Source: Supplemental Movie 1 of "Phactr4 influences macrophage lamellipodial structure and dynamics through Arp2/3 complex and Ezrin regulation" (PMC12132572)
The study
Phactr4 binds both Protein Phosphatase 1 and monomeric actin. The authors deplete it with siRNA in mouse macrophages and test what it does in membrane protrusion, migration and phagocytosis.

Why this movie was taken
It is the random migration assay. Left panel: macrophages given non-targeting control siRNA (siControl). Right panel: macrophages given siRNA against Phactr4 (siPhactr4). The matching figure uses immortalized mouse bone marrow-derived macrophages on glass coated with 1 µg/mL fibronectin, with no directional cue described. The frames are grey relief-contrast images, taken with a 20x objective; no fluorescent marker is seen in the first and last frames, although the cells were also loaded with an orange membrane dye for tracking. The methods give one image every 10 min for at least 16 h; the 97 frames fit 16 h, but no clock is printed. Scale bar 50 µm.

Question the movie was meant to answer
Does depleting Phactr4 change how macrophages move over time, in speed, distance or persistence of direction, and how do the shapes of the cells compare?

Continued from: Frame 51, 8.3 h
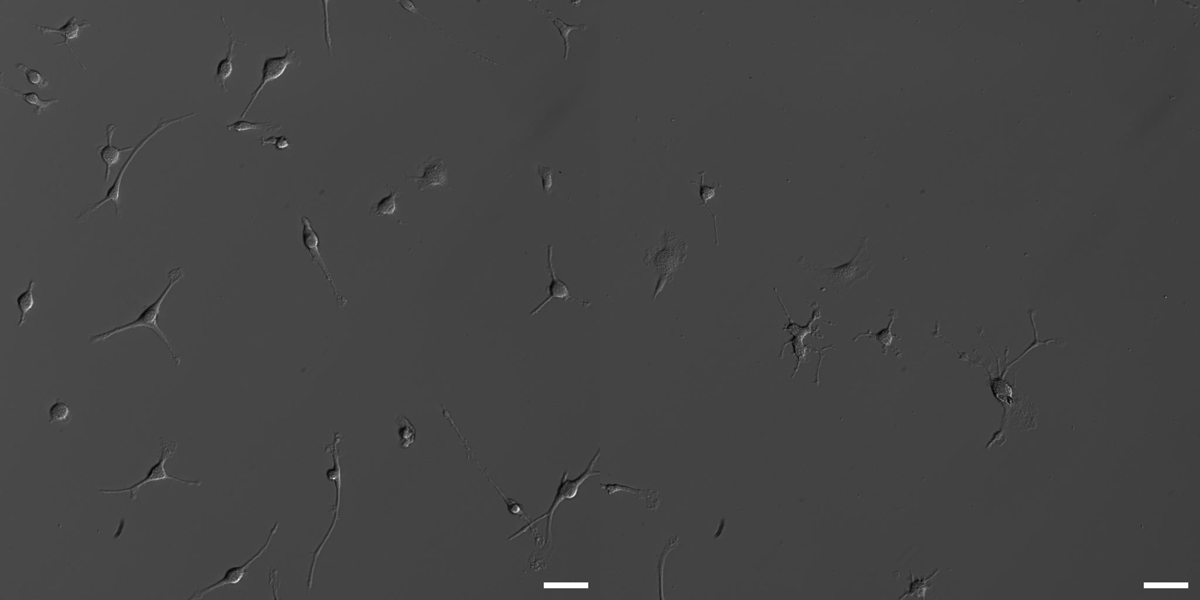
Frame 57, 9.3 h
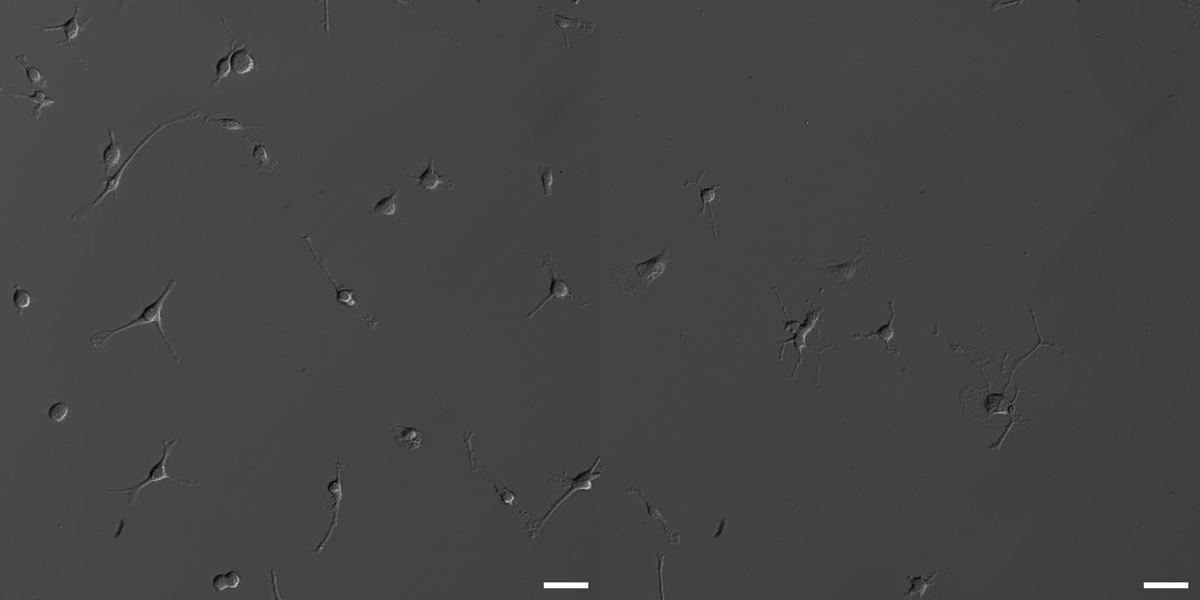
Control macrophages again turn the winning front into travel: with its upper arm lost, the central spindle cell carries its rounded body about 70 µm behind the lower front, mostly by 9.0 h, then slows. The rear draws out a tail whose small spread tip stays put, so incomplete rear release need not stop the run. In the three-armed cell, the left tip fans out as the upper tip loses its ruffle, again fitting competing fronts. A spindle cell at the lower edge gives up its arms by 9.2 h and appears as two round daughters by 9.3 h, so this loss of polarity is mitotic.

The left Phactr4-depleted cell reverses its polarity. It pulls in its tail by 8.5 h, lies flat with no clear axis until 9.2 h, then forms a broad thin front on the side where the tail had been and a taper opposite, with only about 10–15 µm of travel. Rear release alone therefore did not free it to move; choosing a front took most of the hour. In the large cell, the sheet below shrinks by 9.0 h, another opens to its left by 9.3 h, and the body drifts between anchored arms. The depleted cell that came back advances about 55 µm behind its new front, so mobility varies among depleted cells.

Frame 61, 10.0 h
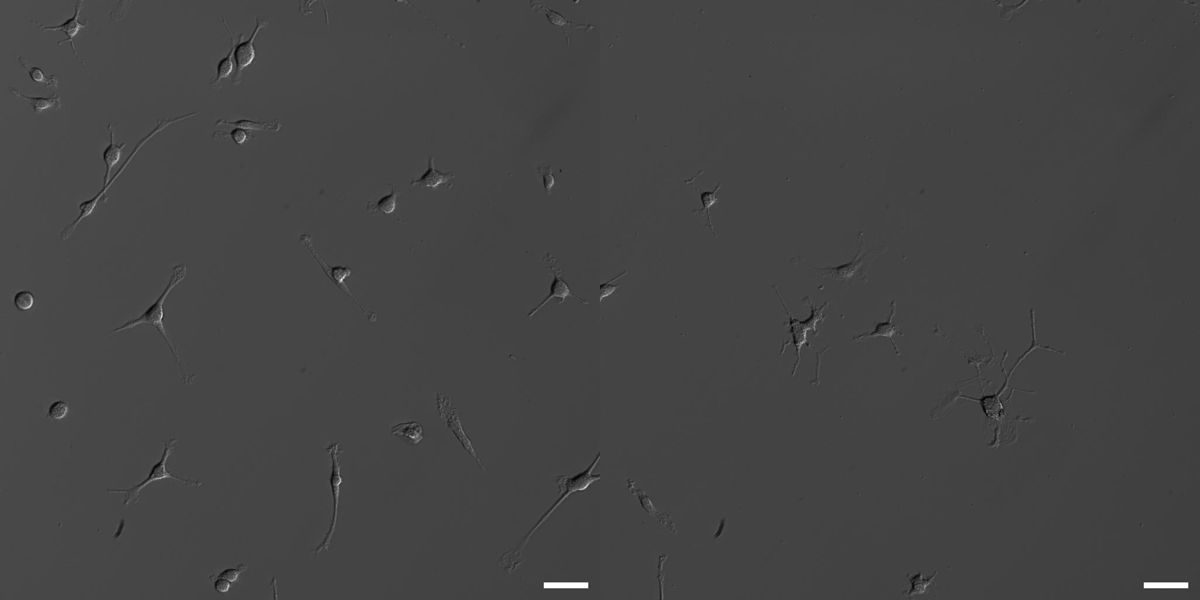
Control macrophages again swap fronts and reverse. A compact cell near the lower right backs out along its old tail, whose far end fans into a broad front, and its body covers roughly 80–90 µm, mostly by 9.7 h; the former leading side becomes the taper, so its rear could rebuild protrusion within minutes. In the long curved cell, the body slides about 40 µm toward its lower tip while the upper arm stays anchored and loses its ruffle. The three-armed cell's left tip collapses and shortens as the upper and lower tips spread, again fitting competing fronts over a fixed body.

The left Phactr4-depleted cell finally turns polarity into travel: it follows its rebuilt front about 60 µm to the field's edge, with the rear following. Its earlier stalling was therefore not a fixed inability to translocate; weakly sustained polarity fits better. In the large depleted cell, the sheet on the left narrows into a new arm between 9.3 and 10.0 h while another sheet opens below, but the body hardly moves. Its branches can thus arise as the remains of fronts that were not followed.

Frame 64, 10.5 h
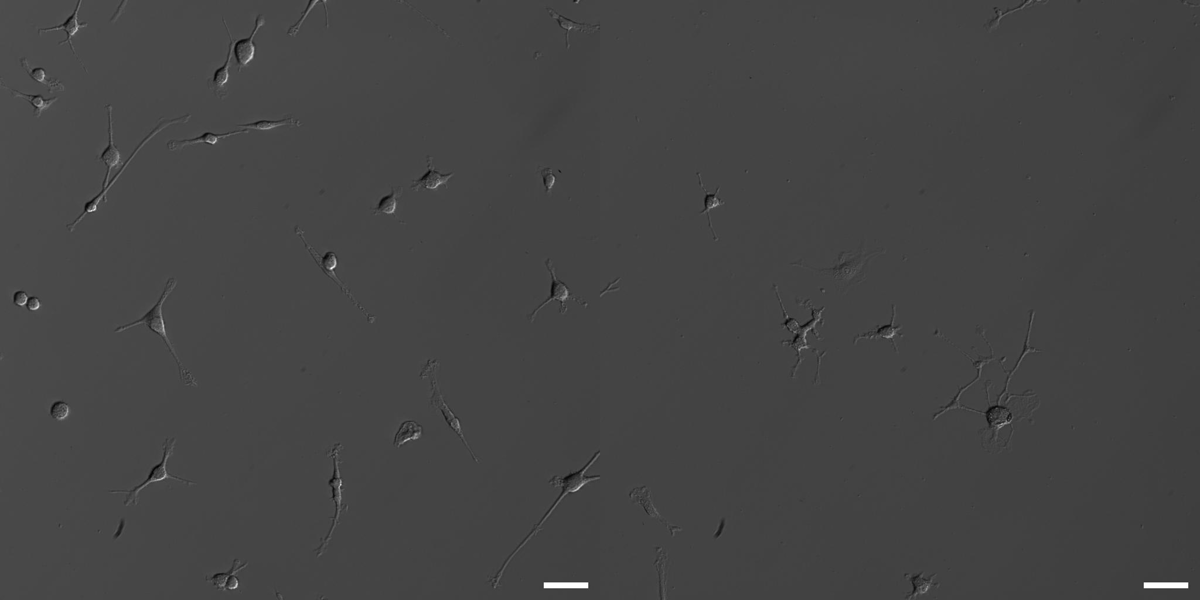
Control macrophages can turn close contact into separation. Near the long curved cell, the compact visitor and the spindle neighbour it had been lying against slide apart, their bodies moving about 30 and 20 µm in opposite directions with ruffled tips facing outward. The two came together from different parts of the field, so they are not sisters parting; contact may have biased protrusion to their free ends. A round cell at the left edge divides by 10.2 h. The central spindle cell slips about 20 µm back toward its upper arm, again not holding a direction. In the three-armed cell, the upper arm shortens about 15 µm, then partly respreads, while the lower tip stays ruffled.

The left Phactr4-depleted cell continues off the field by about 10.2 h, leaving only a tail visible, so its run lasted. The large cell loses several branches and its left processes straighten, fitting raised tension, while new thin sheets open below and beside it; yet its rounder body shifts only about 10 µm. Fewer branches therefore do not guarantee travel. The cell above the cluster flattens thinly in place, showing that spreading persists without translocation.

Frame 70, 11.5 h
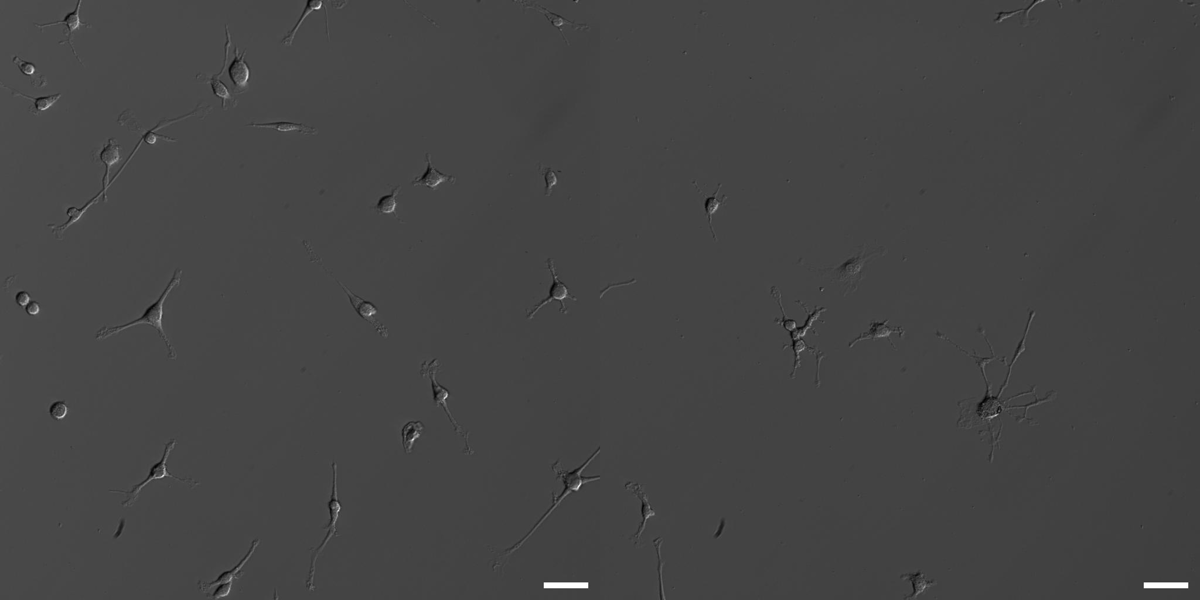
Control macrophages again break a stalemate by losing one arm. The central spindle cell's upper arm collapses by about 50 µm between 10.8 and 11.0 h, fitting sudden adhesion loss, and the body then runs toward its lower tip, covering roughly 70 µm in all. Its rear re-extends a thin process as it goes, so this front again has a rival. In the three-armed cell, the lower arm loses its ruffle and shortens about 35 µm by 11.0 h while the left arm lengthens and fans out, again fitting competing fronts over a fixed body. The compact visitor continues about 65 µm away from the spindle neighbour, then rounds beside the long curved cell's arm with a ruffle beyond it, so contact did not stop protrusion.

The large Phactr4-depleted cell reels in its left branches but builds new ones on the opposite side: the sheet there reaches its widest by 10.7 h, then splits into forked arms by 11.2–11.5 h, and the body shifts only about 15 µm. The front again decays into branches instead of carrying the cell. The thinly spread cell above the cluster gathers up without travelling, so its flattening was reversible.

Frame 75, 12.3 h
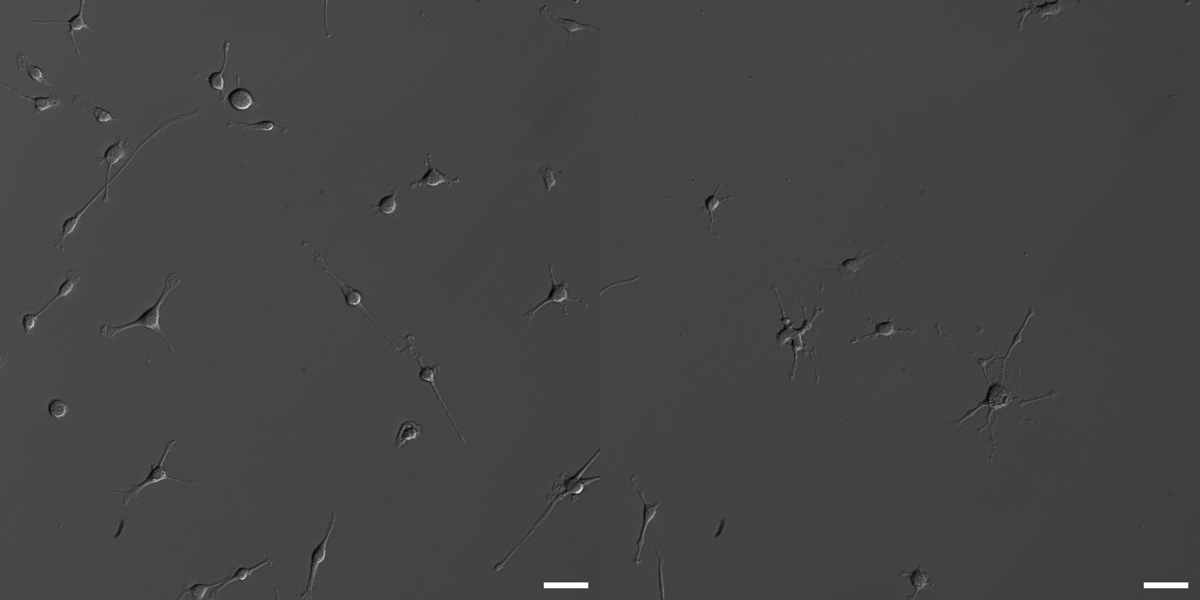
Control macrophages build a front first and travel when the rear lets go. The compact visitor, lying across the long curved cell's arm, fans out a front by 11.8 h but hardly moves until after 12.0 h; its tail then comes in and the body covers about 60 µm, most of it in the last 10 min, so old adhesions probably held it. A spindle cell at the lower edge moves about 55 µm with its upper arm following. The round pair at the left edge, probably recent daughters, parts after 11.8 h, linked by a thin strand, and one develops a ruffled outer tip. A large cell near the top rounds by 12.0 h, possibly entering mitosis. The three-armed cell fans out its upper tip as its lower arm thins, its body still fixed.

The large Phactr4-depleted cell grows a new lower-left arm and, by 12.3 h, opens a thin sheet between its two upper arms, yet its body shifts only about 15 µm. Another, toward the lower left, elongates a thick lower process with little body movement. Protrusion without matching travel therefore persists in these two, while the cluster only reshapes.

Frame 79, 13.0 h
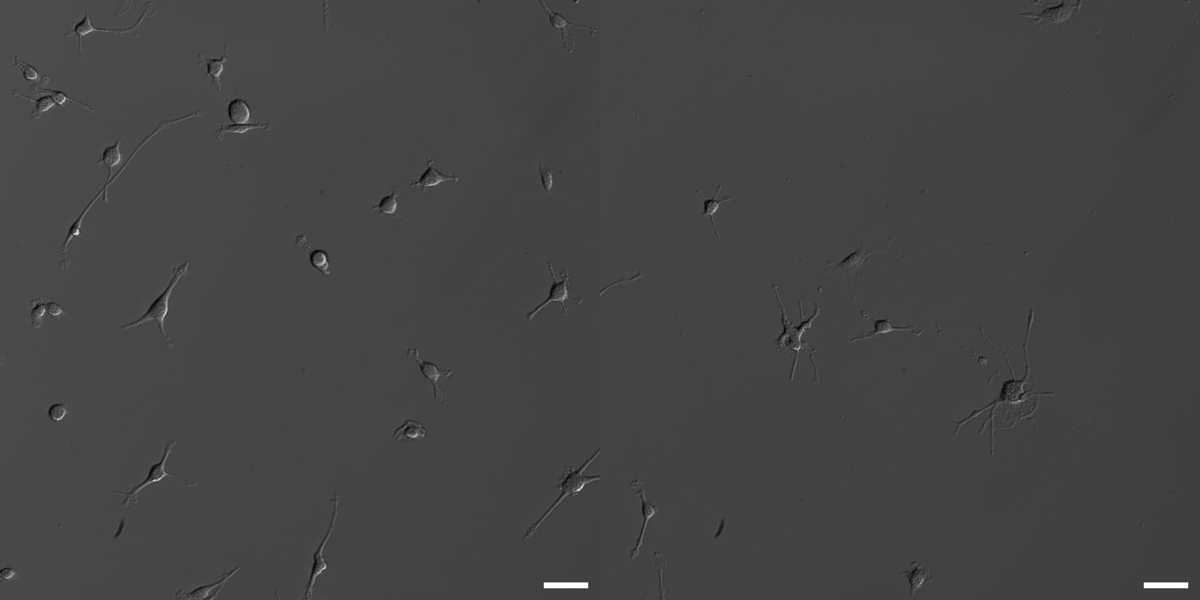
Control macrophages again travel when a rear arm lets go, but arm loss alone does not guarantee movement. The upper of the two central spindle cells creeps until 12.8 h, then its lower arm collapses and the rounded body jumps about 40 µm toward its ruffled upper tip within 10 min, fitting adhesion failure under myosin tension. Its lower neighbour reels in its long arm gradually, by roughly 50 µm, and merely broadens in place. The three-armed cell loses its left ruffle by 12.5 h as its upper tip fans out and its lower arm thickens, fitting competing fronts. The probable daughters at the left edge come back together by 12.7 h, perhaps drawn by their strand, so their parting was temporary. The large round cell has not divided, leaving mitosis unproven.

The large Phactr4-depleted cell switches fronts again. The sheet between its upper arms peaks by 12.5 h and draws the body up toward it, then collapses by 12.7 h; another spreads on its lower right by 12.8 h and the body turns that way, about 25 µm from where it was. The left and upper arms stay anchored throughout, so the body follows each front only while it lasts. The cluster and lower-left cell barely move.

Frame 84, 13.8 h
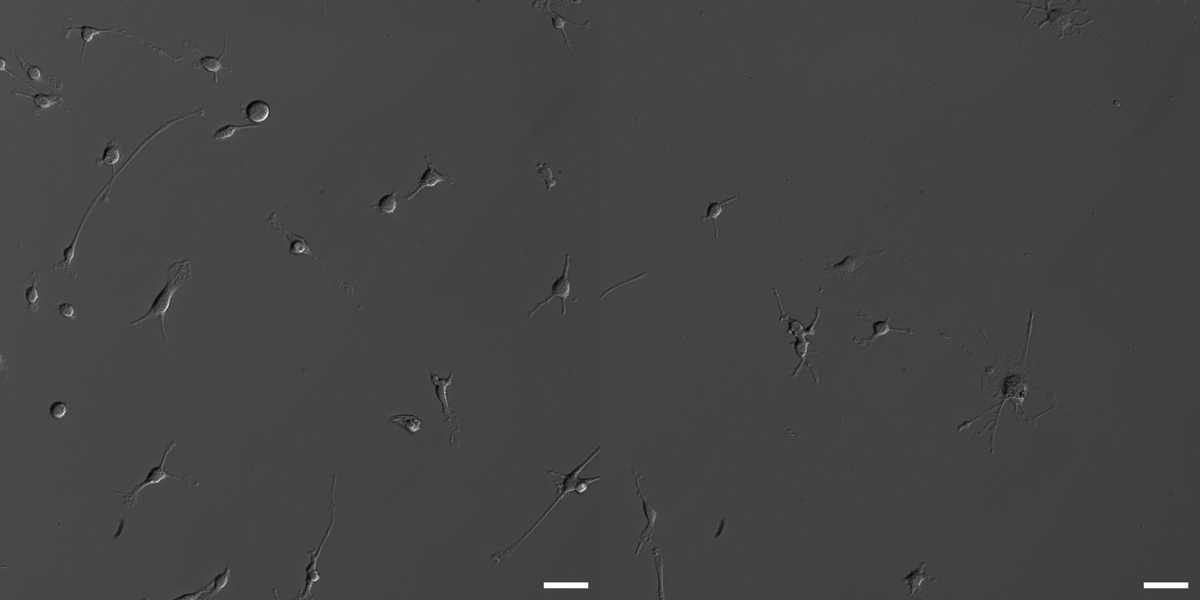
Control macrophages can reverse by making the former rear the new front. At the left edge, one probable daughter separates by 13.3 h and runs about 25 µm downward, but its opposite end ruffles and its body then travels roughly 45 µm back, mostly between 13.5 and 13.7 h, so that front probably held while the lower adhesions yielded. The upper central spindle cell creeps about 25–30 µm toward its upper tip while a new thin process with a spread end grows out behind. The long curved cell's body slides a similar distance as its upper arm stays anchored and stretches. The three-armed cell builds its upper tip into a broad ruffled fan with little body movement. The large round cell partly loses its roundness, then rounds again without dividing, making continuous mitotic rounding since 12.0 h less likely.

The large Phactr4-depleted cell loses its lower-right sheet and opens one on its upper side by 13.3 h. That one is widest at 13.5 h and small by 13.7 h, and another spreads around its upper left by 13.8 h. Each lasts only about 20–30 min and the body stays nearly fixed, fitting unstable front selection.

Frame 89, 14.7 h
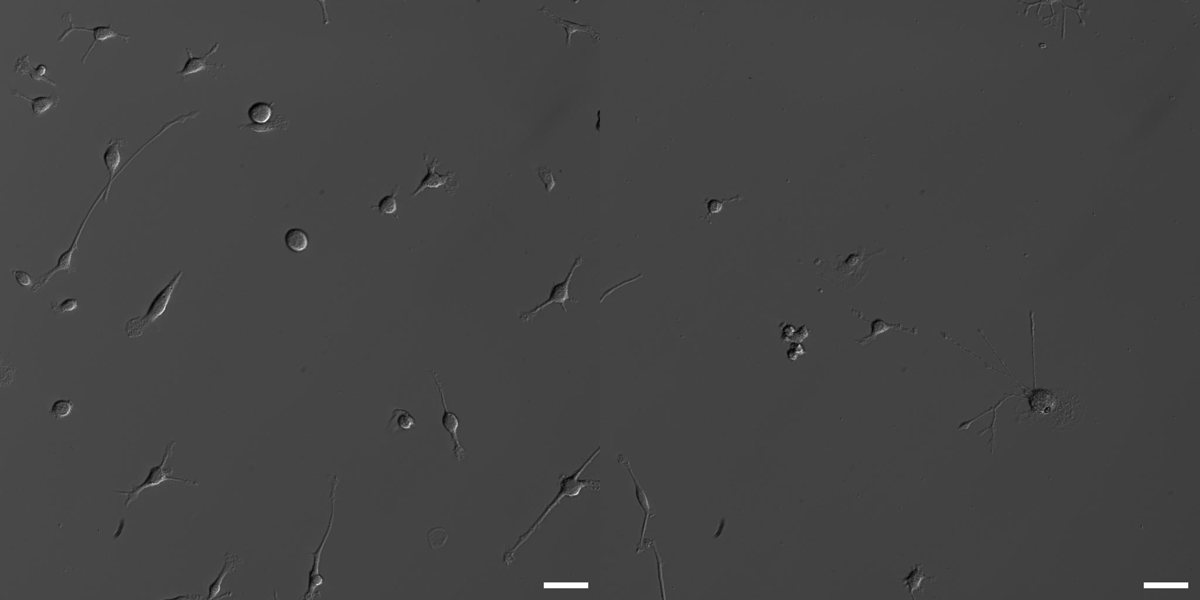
Arm loss now has two outcomes in control macrophages: travel, or collapse of polarity. The upper central spindle cell keeps two opposed tips until 14.3 h, then pulls in both and is round by 14.7 h. This may be mitotic entry, though no division is seen. Its lower neighbour instead moves about 35–40 µm toward its lower tip, drawing out a thin tail. The three-armed cell withdraws its lowest arm by 14.2 h and fans out its left arm as the large upper fan shrinks to a taper, reversing its polarity with little body movement. The large round cell remains undivided.

The Phactr4-depleted cluster lets go of the dish: arms whose tips had held the same spots for almost 14 h come in by 14.2 h, leaving two smooth, rounded cells. By 14.5 h each has become a pair of smaller round bodies. Two nearly simultaneous divisions are the likeliest reading, since the split follows rounding within 20–30 min, as in dividing controls, although blebbing is not excluded. In other cells CDK1 links adhesion disassembly to division (PMC6122981). These cells can thus release long-held arms when they round. The large depleted cell advances about 35 µm after 14.0 h, with a thin sheet ahead and old arms stretched behind, so anchored branches slow travel at most.

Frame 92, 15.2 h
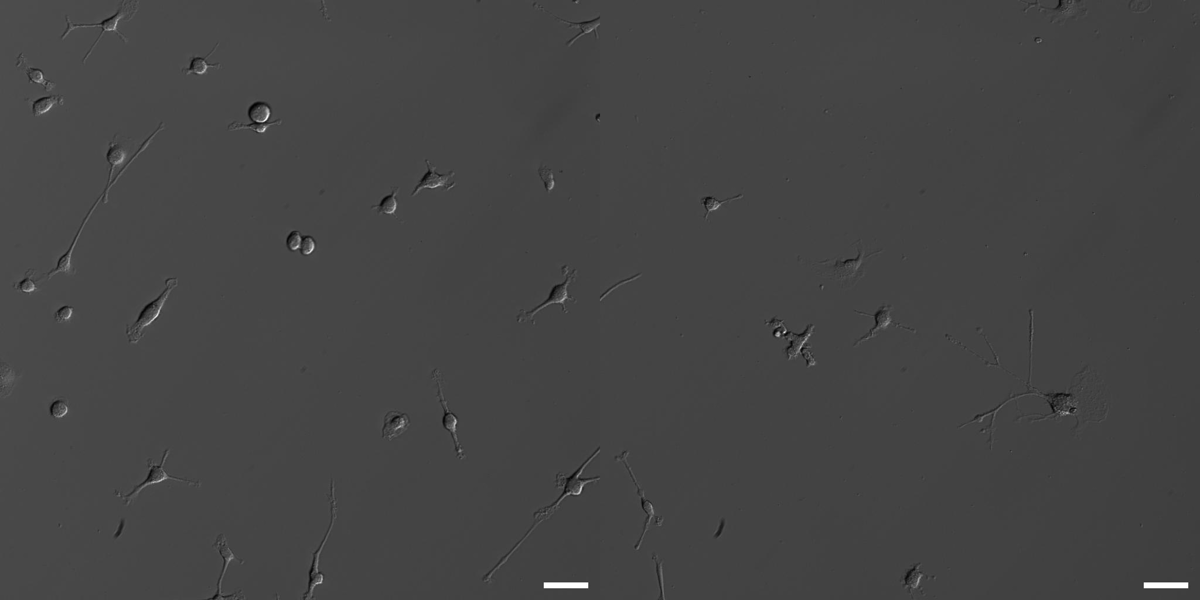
Control macrophages divide as well as crawl here: the central cell that had rounded by 14.7 h splits into two round daughters between 15.0 and 15.2 h, supporting mitotic entry rather than failed polarity. The large round cell nearer the top still has not divided. The long curved cell shortens its upper arm by about 40 µm, mostly by 15.0 h, and the arm straightens, but the body barely moves, so retraction need not produce travel. The spindle below it, which is the former three-armed cell, narrows its broad lower front as its former tail fans out, probably reopening competition between ends.

The Phactr4-depleted cluster is respreading. One body flattens by 14.8 h and the others put out jagged processes by 15.0–15.2 h, which fits daughters regaining adhesion and makes death of the whole group less likely; some of the smallest round pieces could still be blebs or fragments. The large depleted cell advances another 25 µm or so behind a thin sheet that, unlike earlier ones, has now lasted more than an hour. Its upper and left arms stay anchored and stretch, so a sustained front can move the body despite incomplete rear release.

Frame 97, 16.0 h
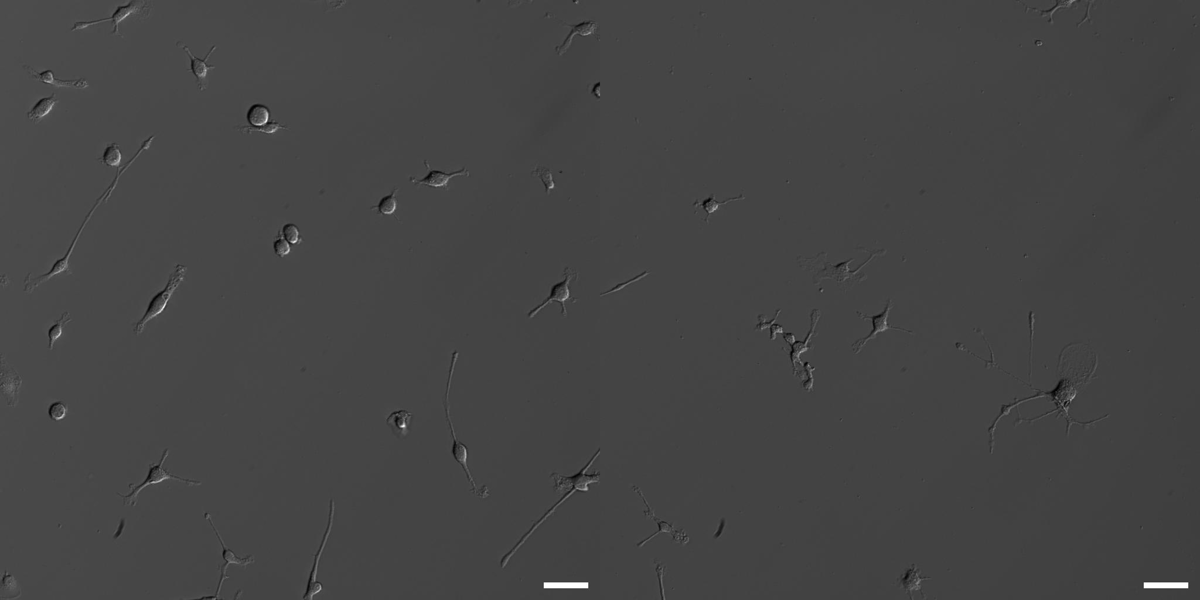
Control macrophages finish still switching between ends. The former three-armed cell confirms that competition had reopened: its old tail swells into a broad ruffled fan by 15.7–15.8 h, then narrows by 16.0 h, carrying the body only about 15 µm. The lower central spindle instead advances about 35 µm toward its lower tip while its upper arm also extends, so travel can proceed with both ends growing. The new daughters pivot around each other but stay mostly round, so respreading is not immediate. The large round cell is still undivided; it last loosened its shape at 13.3–13.7 h, so it has now been continuously round for more than two hours, long compared with the half hour or so of the dividing neighbours.

The Phactr4-depleted cluster, now a chain of about four bodies, rebuilds branching arms in place. The large cell's long-lived sheet is gone by 15.7 h and another forms above, while the body shifts about 15 µm or less: again front turnover. The tip of its upper arm still sits where it was hours ago. Yet a depleted cell near the field's left edge moves roughly 25 µm as its upper arm shortens. Depletion therefore spares protrusion and some retraction; sustained, coordinated fronts seem weaker, but so few cells need tracking statistics.

